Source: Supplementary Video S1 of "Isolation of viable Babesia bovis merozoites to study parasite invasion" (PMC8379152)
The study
The authors look for ways to synchronise cultures of B. bovis, a tick-borne single-celled parasite that lives inside bovine red blood cells, so that its invasion of and development in these cells can be studied.

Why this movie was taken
It is the basic description of untreated parasites in culture, before any drug or purification is tested. The parasites express GFP (green), with the gfp gene replacing the tpx-1 gene; this line was reported to have no growth defect. Bovine red blood cells are seen in grey by transmitted light (DIC). The culture was loaded in a sealed shallow chamber (0.15 mm deep) and filmed at 37 °C on a confocal microscope, one image every 30 s, in a session of 24 h. This file is a single small field; its printed clock (h:min:s) runs from 00:00:00 to 11:19:30. Many consecutive frames in the file are repeats. Scale bar 5 µm.

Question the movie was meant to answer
What do individual parasites do in and around red blood cells over several hours, and when does each change happen?

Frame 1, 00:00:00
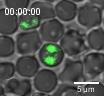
*Babesia bovis* multiplies asexually inside bovine red cells. From other work, a merozoite attaches, pushes itself in within a minute or so, sheds the vacuole membrane it entered in, and then feeds and grows directly in the host cytoplasm. It rounds into a ring-like or amoeboid form, then usually divides by binary fission into two pear-shaped daughters, which leave, destroying the host cell, and must quickly find new red cells. The red cell has no nucleus or protein synthesis of its own, so GFP here marks parasite cytoplasm, while DIC shows whether each host cell stays intact. Following single parasites will time fission, egress, reinvasion and regrowth, which an unsynchronised culture blurs together.

At the start, the central red cell is intact and holds two separate, strongly GFP-positive bodies, each about 2 µm long in a host about 5 µm across. They are probably sister parasites after fission, perhaps close to egress, although two independent invasions would look similar, and the faint signal between them could be a remaining link or just blur. A neighbouring cell holds two dimmer bodies, perhaps lying partly out of focus or expressing less GFP. The other red cells show no GFP, and no free merozoite is evident, so potential hosts surround the infected cell at close range.

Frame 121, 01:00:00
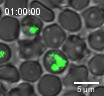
The central red cell holds several parasites, not one pair, so its founder has probably divided more than once. Three separate GFP-positive bodies lie side by side at 00:09 and 00:12, and at 00:22:30 two bright and two fainter ones share the intact host. This fits a four-parasite stage such as the tetrad, or Maltese cross, described in *B. divergens* (PMC7565898), although *B. bovis* more often makes two daughters. The two bodies at 00:00 were probably the ones then in focus. Several merozoites invading the same cell could also give this count.

The parasites shift within their host between successive views, so the broad, lobed outline at 01:00 is best read as several overlapping bodies, not one spread trophozoite. Their combined in-focus GFP area stays near 8 to 10 µm² through the hour without rising, so no net growth is seen; they may be mature and awaiting release.

The neighbouring parasite changes between compact, elongated and two-lobed forms and is compact now, through reshaping or a change of focus. Another infected cell has drifted in alongside the group, already carrying its parasite. No egress or invasion is seen in this hour.

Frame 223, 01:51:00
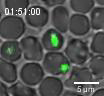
The parasites in the central red cell have left and destroyed their host, and one has probably taken over a neighbour. At 01:06:00 the host is intact and full of GFP-positive bodies; at 01:07:30 it is gone, leaving a featureless gap of its size, as expected once a lysed cell spills its haemoglobin. Drift of the intact host is unlikely because its neighbours barely moved.

By 01:07:30 the adjoining, previously GFP-negative red cell carries a compact parasite within its outline, and by 01:15 this cell has slid into the gap. In *B. divergens*, four-parasite stages leave within about 40 s on average and invasion from release to entry takes about 72 s (PMC6148197), so egress and reinvasion could both fit within 90 s. Later the parasite hugs its host's edge, even seeming to overhang it at 01:25, so full internalisation is not proven. If the host held three or four parasites, most siblings are lost from view; a faint spot at the new host's margin at 01:09 may be one.

The parasite in the other nearby infected cell, probably the one present before, alternates between compact and elongated shapes within an intact host, with no clear fission. The infected cell farther out mainly fades in and out of focus.

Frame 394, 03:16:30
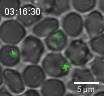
Each infected cell is passing through an intracellular stage without release: over these 85 minutes all three hosts stay intact, and no egress or new invasion is evident. In the upper host the parasite behaves like an amoeboid trophozoite. It puts out a narrow extension by 02:04, looks like two bodies at 02:10:30 and 02:19, is one broad lobed mass at 02:34, and ends as a thin, ring-like spread. Because the two-body form does not last, it is more likely lobes at different depths than fission, though two parasites passing through focus are possible.

The parasite in the recently infected cell remains compact and at the host's margin, with no measurable increase in its largest in-focus area, about 3.5 to 4 µm². It lies at the border with the upper host from 02:22:30 to 02:27, on the far flank at 02:34, and back by 03:01, so either the red cell is rolling or the parasite is travelling beneath its membrane. Persistence about two hours after the egress favours an internal parasite, but the overhang leaves this unproven.

The lower GFP signal now probably reflects focus or bleaching, not parasite decline.

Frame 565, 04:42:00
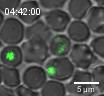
The parasites stay in their hosts without progressing visibly: all three infected cells remain intact, and no fission, egress or new invasion appears. The upper parasite repeatedly remodels itself, compact at 03:31, elongated or lobed by 03:58, compact again by 04:13, and thin and spread now. Such reversibility within minutes suggests a flexible trophozoite changing shape and tumbling through the focal plane, not progressing steadily toward division.

The parasite in the more recently infected cell stays about 2 µm across, so growth is not evident, but it shifts from one margin to the opposite side by 04:13, then to the border with the upper host at 04:28, and back. It may be gliding beneath the membrane, or its host may be rolling. At 03:58 it lies within the host outline, and it has remained with this cell for over three hours, so internalisation is now more likely, though a parasite above or below the cell is not excluded.

GFP is bright again in all three parasites at various times, so the earlier dimming was probably focus rather than bleaching.

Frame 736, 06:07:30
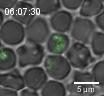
The parasites remain inside intact red cells, with no completed fission, egress or invasion, but the more recently arrived one is becoming pliable. It had been compact; at 05:54 and 05:55:30 it is broad and bent into lobes, and at 06:04:30 it is stretched along the host's margin. In *B. divergens*, trophozoites likewise turn amoeboid before budding into two (PMC7565898), so this may be preparation for division, though its largest in-focus area has not clearly increased.

This parasite mostly keeps to one side of its host, suggesting less gliding or rolling than before. The host tapers there at 04:55 and 05:52, so the parasite may be pushing the membrane outward or lying partly over it; internalisation remains likely but unproven. Its present faintness is probably focus.

The upper parasite keeps reshaping: compact at 05:15, two-lobed at 05:40:30, a broad band by 05:52 and now spread through much of its host. One focal plane cannot separate growth from flattening, or one lobed parasite from two that overlap. The outer parasite's GFP vanishes at 05:10 and 05:39 but returns by 05:52, again probably through focus.

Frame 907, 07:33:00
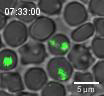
The parasite in the more recently infected cell has most likely divided in two, about five hours and 20 minutes after it took over this host. Until 06:28:30 it is single and dim beside the upper host. By 06:30:00 two similar-sized GFP bodies form a bright figure-eight, and they stay paired and touching, apart from focus changes, until about 06:52:30. From 06:54:00 they are separated by about 2 to 2.4 µm, most clearly at 07:27:00; now they appear as one elongated, two-lobed mass. The sudden appearance of the figure-eight probably reflects a constricting parasite coming into focus, so the start of fission may be earlier, and a thin link between the bodies would not be resolved. Both bodies lie within the host outline, which strengthens internalisation.

The upper parasite is compact and bright by 06:49, shows two bodies at 06:13:30, 06:27 and 07:21, appears as one in between, and shows two again now. This may be two parasites alternately overlapping or one flexible trophozoite; earlier two-body forms also reverted. The outer parasite remains single; no host lyses and no invasion is seen.

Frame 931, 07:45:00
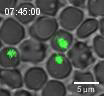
The recently infected cell now most likely holds two daughter parasites from late or completed fission. At 07:37:30 a clear gap separates two similar GFP bodies; at 07:39 they seem joined by a narrow bridge, and at 07:43:30 they form a V meeting near the host's margin. This resembles the paired pear-shaped daughters described for *B. bovis*, often still joined at their narrow ends, though a thin link is beyond what this resolution can settle. The pair shifts within minutes from the side away from the upper host to the side facing it, either because the red cell rolls or because the daughters move. Only one body shows at 07:45, as at 07:34:30, so the other is probably stacked or out of focus; the intact host argues against egress.

The upper parasite mostly appears as a single compact mass after 07:33, so its fission is now less certain. All three hosts remain intact, and the outer parasite only fades and returns, probably through focus.

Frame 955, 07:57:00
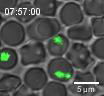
The paired parasites in the recently infected cell remain inside it and are changing position quickly, still short of egress. Between 07:46:30 and 07:49:30 the visible GFP body shifts from the side facing the upper host to the opposite side, about 2 to 3 µm, while the host stays in place and intact. At 07:52:30 two bodies lie apart with faint signal between them, and now they lie end to end along the far margin, which fits two daughters still joined or merely touching. Daughters gliding by actin-myosin motility before egress could explain this, but the smooth, round host may instead be rolling, and such shifts also occurred before the pair appeared.

The upper parasite shows two bodies at 07:49:30 and 07:51, with the brighter one switching sides, then one compact body, a faint spread at 07:55:30, and a compact body again. Fission is possible, but a flexible trophozoite crossing the focal plane explains it equally well. The outer parasite remains single, and no host lyses.

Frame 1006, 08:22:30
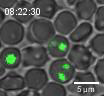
The pair in the recently infected cell now looks like a durable paired stage, not a parasite briefly pulled into two lobes. Two similar GFP bodies stand about 2 µm apart at 08:10:30 and again now, and between these times they form an arch meeting at the host's margin at 08:18. Daughters hinged at their narrow ends could open and close this way, with the link out of focus when they look separate; fully separated sisters that sometimes touch fit as well. Their shift across the host and back within minutes again suggests gliding or a rolling cell.

The pair has now persisted about 1 h 50 min since 06:30 without egress, so fission does not trigger immediate exit here; daughters probably still need to mature.

The upper parasite remains pliable, stretching into a band by 08:06, loosening by 08:13:30 and compacting by 08:18. The faint second patch now could be a daughter or an out-of-focus lobe. The outer parasite stays single, and all three hosts remain intact.

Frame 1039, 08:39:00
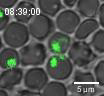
The paired daughters remain inside an intact host, more than two hours after they first appeared, and keep moving along its periphery. Two bodies lie in adjoining positions at 08:25:30, stand about 2 µm apart at 08:31:30, and one slender form hugs the margin away from the upper host at 08:36. Three minutes later, a bright body and a fainter one lie at the opposite side, beside the upper host. Gliding beneath the membrane is plausible, but a rolling red cell would carry both parasites around in the same way. The fainter body now straddles the host's edge, perhaps pressing on the membrane; without lysis or a free parasite, this is not evidence of egress.

The upper parasite loosens into an irregular, spread form at 08:31:30, then gathers into a bright mass with a faint extension. That reversibility still favours a pliable trophozoite over completed fission. The outer parasite fades and returns, again probably through focus or host rotation. Another infected cell has entered at the edge of the field, probably by drift.

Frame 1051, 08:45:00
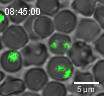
The paired daughters remain together inside their intact host. At 08:42:00 only one faint body is in focus, beside the upper host; at 08:43:30 both are visible again, one near the middle and the brighter one on the far side, about 2 and 3.5 µm from that position. Which daughter moved how far is therefore uncertain, but the pair's rearrangement fits gliding, or a rolling red cell carrying both. The fainter body, which straddled the cell edge at 08:39, is not left outside, so that overhang was probably not the start of egress. The outer, single parasite also crosses its host between 08:43:30 and 08:45, so such rapid shifts are not specific to mature daughters.

The upper parasite changes from a faint, spread signal to one compact body at 08:43:30, then to two similar bodies about 2.5 µm apart at 08:45. Ninety seconds is probably too short for fission, so two existing daughters may have been stacked and then come into view side by side. This strengthens the case for fission, but a spread or ring-shaped trophozoite cut twice by the focal plane would look the same.

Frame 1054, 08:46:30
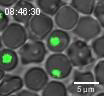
The upper parasite is back to one compact, bright body about 2 µm across, 90 seconds after showing two bodies about 2.5 µm apart. Fission cannot reverse, so either two daughters now lie stacked or one is out of focus, or a single pliable trophozoite has drawn its spread cytoplasm together. The strong, rounded GFP signal fits either contraction or overlap; this host lacks the persistent pair seen in its neighbour, but one focal plane could hide a second parasite here just as it does there.

In that neighbour only one daughter is visible, at the margin away from the upper host and about 2 µm from the brighter body's previous position. Its sister is probably above, below or behind it: the host is intact and no free parasite appears, so one daughter has not evidently left. Gliding or host rolling remains possible, with slight drift of the whole group adding little. The outer parasite stays single and compact.

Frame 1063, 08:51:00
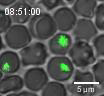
The two daughters are still together in their intact host. The second is visible again by 08:48:00 and 08:49:30, about 2 to 2.5 µm from its sister, which confirms that only focus or overlap hid it at 08:46:30. The brighter body is first the one at the margin, then the inner one, so the pair is probably tilting through the focal plane. The single form at 08:51:00, elongated and tapering toward the margin, could be one pear-shaped daughter seen lengthwise or both overlapping.

The upper parasite material goes from compact to a ragged patch beside the lower host, then to a band about 3 µm long, then to one mass again. A pliable trophozoite and two or more daughters moving past one another fit equally well, so its stage cannot be told from shape. The outer parasite shifts to its host's edge and looks smaller and dimmer, probably through focus. Nearby uninfected cells are sliding over one another, so host rolling remains a real alternative to parasite gliding. No egress or invasion occurs.

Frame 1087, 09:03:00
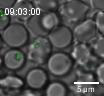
The upper parasite has most likely left its host and destroyed it between 08:51:00 and 08:52:30, and one daughter has probably taken over a neighbour. The upper red cell is replaced by a featureless gap, while the previously GFP-negative cell beside it carries a parasite about 1.4 µm across at its margin; an uninfected cell then fills the gap. The loss of one cell argues against simple drift. The new body is smaller than the mass in the lost host, which suggests one of two or more daughters, and release itself implies that mature merozoites were present. The siblings cannot be traced. The new parasite still overhangs the margin at 08:57, so full entry is unproven.

The pair in the lower host remains inside: pear-shaped and touching at narrow ends at 08:57, 2.3 µm apart at 08:58:30, and end to end at 09:01:30. At 09:03 GFP fades in every infected cell as focus shifts, so the pair's absence and the new host's crumpled look are not yet evidence of egress or damage.

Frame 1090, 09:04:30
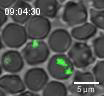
The pair is still inside its host, so its disappearance at 09:03 was a focus effect, not egress. With focus restored, two strongly GFP-positive daughters lie about 2.6 µm apart, centre to centre, within an intact red cell. The inner one tapers toward its sister, and only a weak signal lies between them. This is the pear-shaped, end-to-end arrangement expected of *B. bovis* daughters before release, either still tethered or merely touching, now just over two and a half hours after the pair first appeared.

The newly infected cell also has a smooth, continuous outline again, so its crumpled look is not evidence of damage. Its parasite remains compact, about 1.4 µm across, at the margin facing an uninfected neighbour. Twelve minutes after the probable egress it has not visibly spread, as in the earlier takeover, but full entry remains unproven.

The outer parasite, dim and single, now lies on the opposite side of its host, through gliding or host rolling. No lysis or new invasion is visible.

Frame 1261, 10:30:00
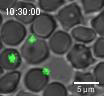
The paired daughters have left and destroyed their host, and one has probably reached another red cell. At 10:15 and 10:16:30 both daughters are slender and pressed along the margin in a V, and at 10:28:30 the host is still intact with one in focus. At 10:30:00 a pale, featureless area of the host's size remains, as expected once haemoglobin escapes. A compact GFP-positive parasite, about 1.5 µm across, sits at the edge of the adjoining, previously GFP-negative cell. It may be attached, entering or just inside; its sister is not visible.

This lineage gives the movie's clearest timing: takeover by 01:07:30, a pair from 06:30, and egress between 10:28:30 and 10:30:00. The parasite therefore spent about 9 h 20 min in this host, and the daughters stayed nearly four hours after the pair appeared, probably maturing.

The parasite that reached a neighbour near 08:52 remains small. It shifts along its host's margin, often protruding beyond the outline, as at 09:42 and 10:15, so it may still be attached outside rather than internalised. The outer parasite is often brighter and broader but remains single, possibly growing.

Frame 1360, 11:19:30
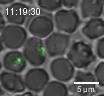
The released daughters are settling unevenly: one contact was brief, while another red cell may now be infected. The parasite at the edge of the lower red cell is gone by 10:31:30, though its host stays smooth and in place, so it probably detached without entering. In other work, *B. bovis* merozoites may touch several red cells before invading one (PMC3323635). A faint GFP patch then appears at the margin of the neighbouring spiky red cell at 10:34:30, lies within its outline at 10:43:30, and recurs at 10:55:30, 11:04:30 and 11:06. This could be either daughter, now mostly out of focus; the signal is too weak and intermittent to prove invasion. An uninfected cell fills the lysed host's gap by 10:46:30.

The parasite acquired near 08:52 also disappears from 10:33 to 10:37:30, returns at 10:39 and several times later, and lies on the opposite margin by 11:09, where its host meets another cell. Nearly two and a half hours after takeover it is still compact and peripheral, so it may be internal or attached outside.

The outer parasite looks broad and bright at 11:03; its small, faint form now is probably focus. If it is the same parasite seen since 01:00, it has been in its host for over ten hours without visible egress, suggesting that cycle length varies.

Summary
*Babesia bovis* lives by using up red cells: parasites grow and divide inside one, destroy it and must find another cell nearby. GFP reports parasite cytoplasm, and DIC shows host integrity.

The central host held at least three and probably four parasites, a multi-parasite stage resembling a tetrad. It lysed between 01:06:00 and 01:07:30, when a neighbour acquired a parasite. That parasite stayed compact for hours, became lobed near 05:54 and was a touching pair by 06:30:00, with the two bodies separate from 06:54:00. Their host was intact at 10:28:30 and gone at 10:30:00. One probable daughter touched a neighbour and was gone by 10:31:30; a faint GFP patch then recurred in a spiky neighbouring cell from 10:34:30.

The upper parasite material kept reshaping, sometimes as two bodies, until its host disappeared between 08:51:00 and 08:52:30, when another neighbour acquired a small parasite. The outer parasite stayed single throughout. Parent and offspring are inferred from timing and proximity, and one focal plane often hid parasites.

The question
Partly answered. One lineage gives a nearly complete cycle: takeover by 01:07:30, a pair about 5 h 20 min later (06:30), and egress at 10:28:30 to 10:30:00, so about 9 h 20 min in the host and nearly 4 h as a pair. Host loss is the clearest event, timed to within 90 s in all three cases.

The number released varies: several parasites left the central host, two the later one. The start of division is uncertain, because lobed forms and daughters look alike in one plane. Entry is never resolved as attachment followed by internalisation, and most released siblings are lost. The outer parasite's long single stage suggests variable timing, but one complete lineage cannot give a typical duration.

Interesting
1. One red cell apparently released three or four parasites, while its offspring left after one division and a wait of nearly 4 h. Parasites may either exit as a pair or divide again. Confidence is moderate: the count is from one focal plane, and multiple invasion could also explain it. In *B. divergens*, raising cGMP signalling induces egress, while blocking egress stimulates further replication (PMC12872469). Three-dimensional imaging with a nuclear marker, with that signal raised or blocked, would test whether egress timing sets parasite number.

2. Parasites changed position in their hosts within minutes, as the pair did between 08:42:00 and 08:43:30, by about 2 to 3.5 µm. This could be motility inside the cell or host rolling. The changed position of the GFP is certain, its cause is not, and a hidden sister can look like movement. Marks on the red-cell membrane would separate rolling from gliding, and cytochalasin D, which stops *B. bovis* gliding outside cells (PMC3323635), should stop only active motility.

3. Each host loss was followed by a parasite at an adjoining cell, yet one contact lasted less than 3 min and another parasite often protruded beyond its host. Spread may be local, with contact not guaranteeing entry. Confidence is low to moderate: three cases in packed cells. Varying cell density and labelling host membranes during fast volume imaging would measure invasion distance and success.

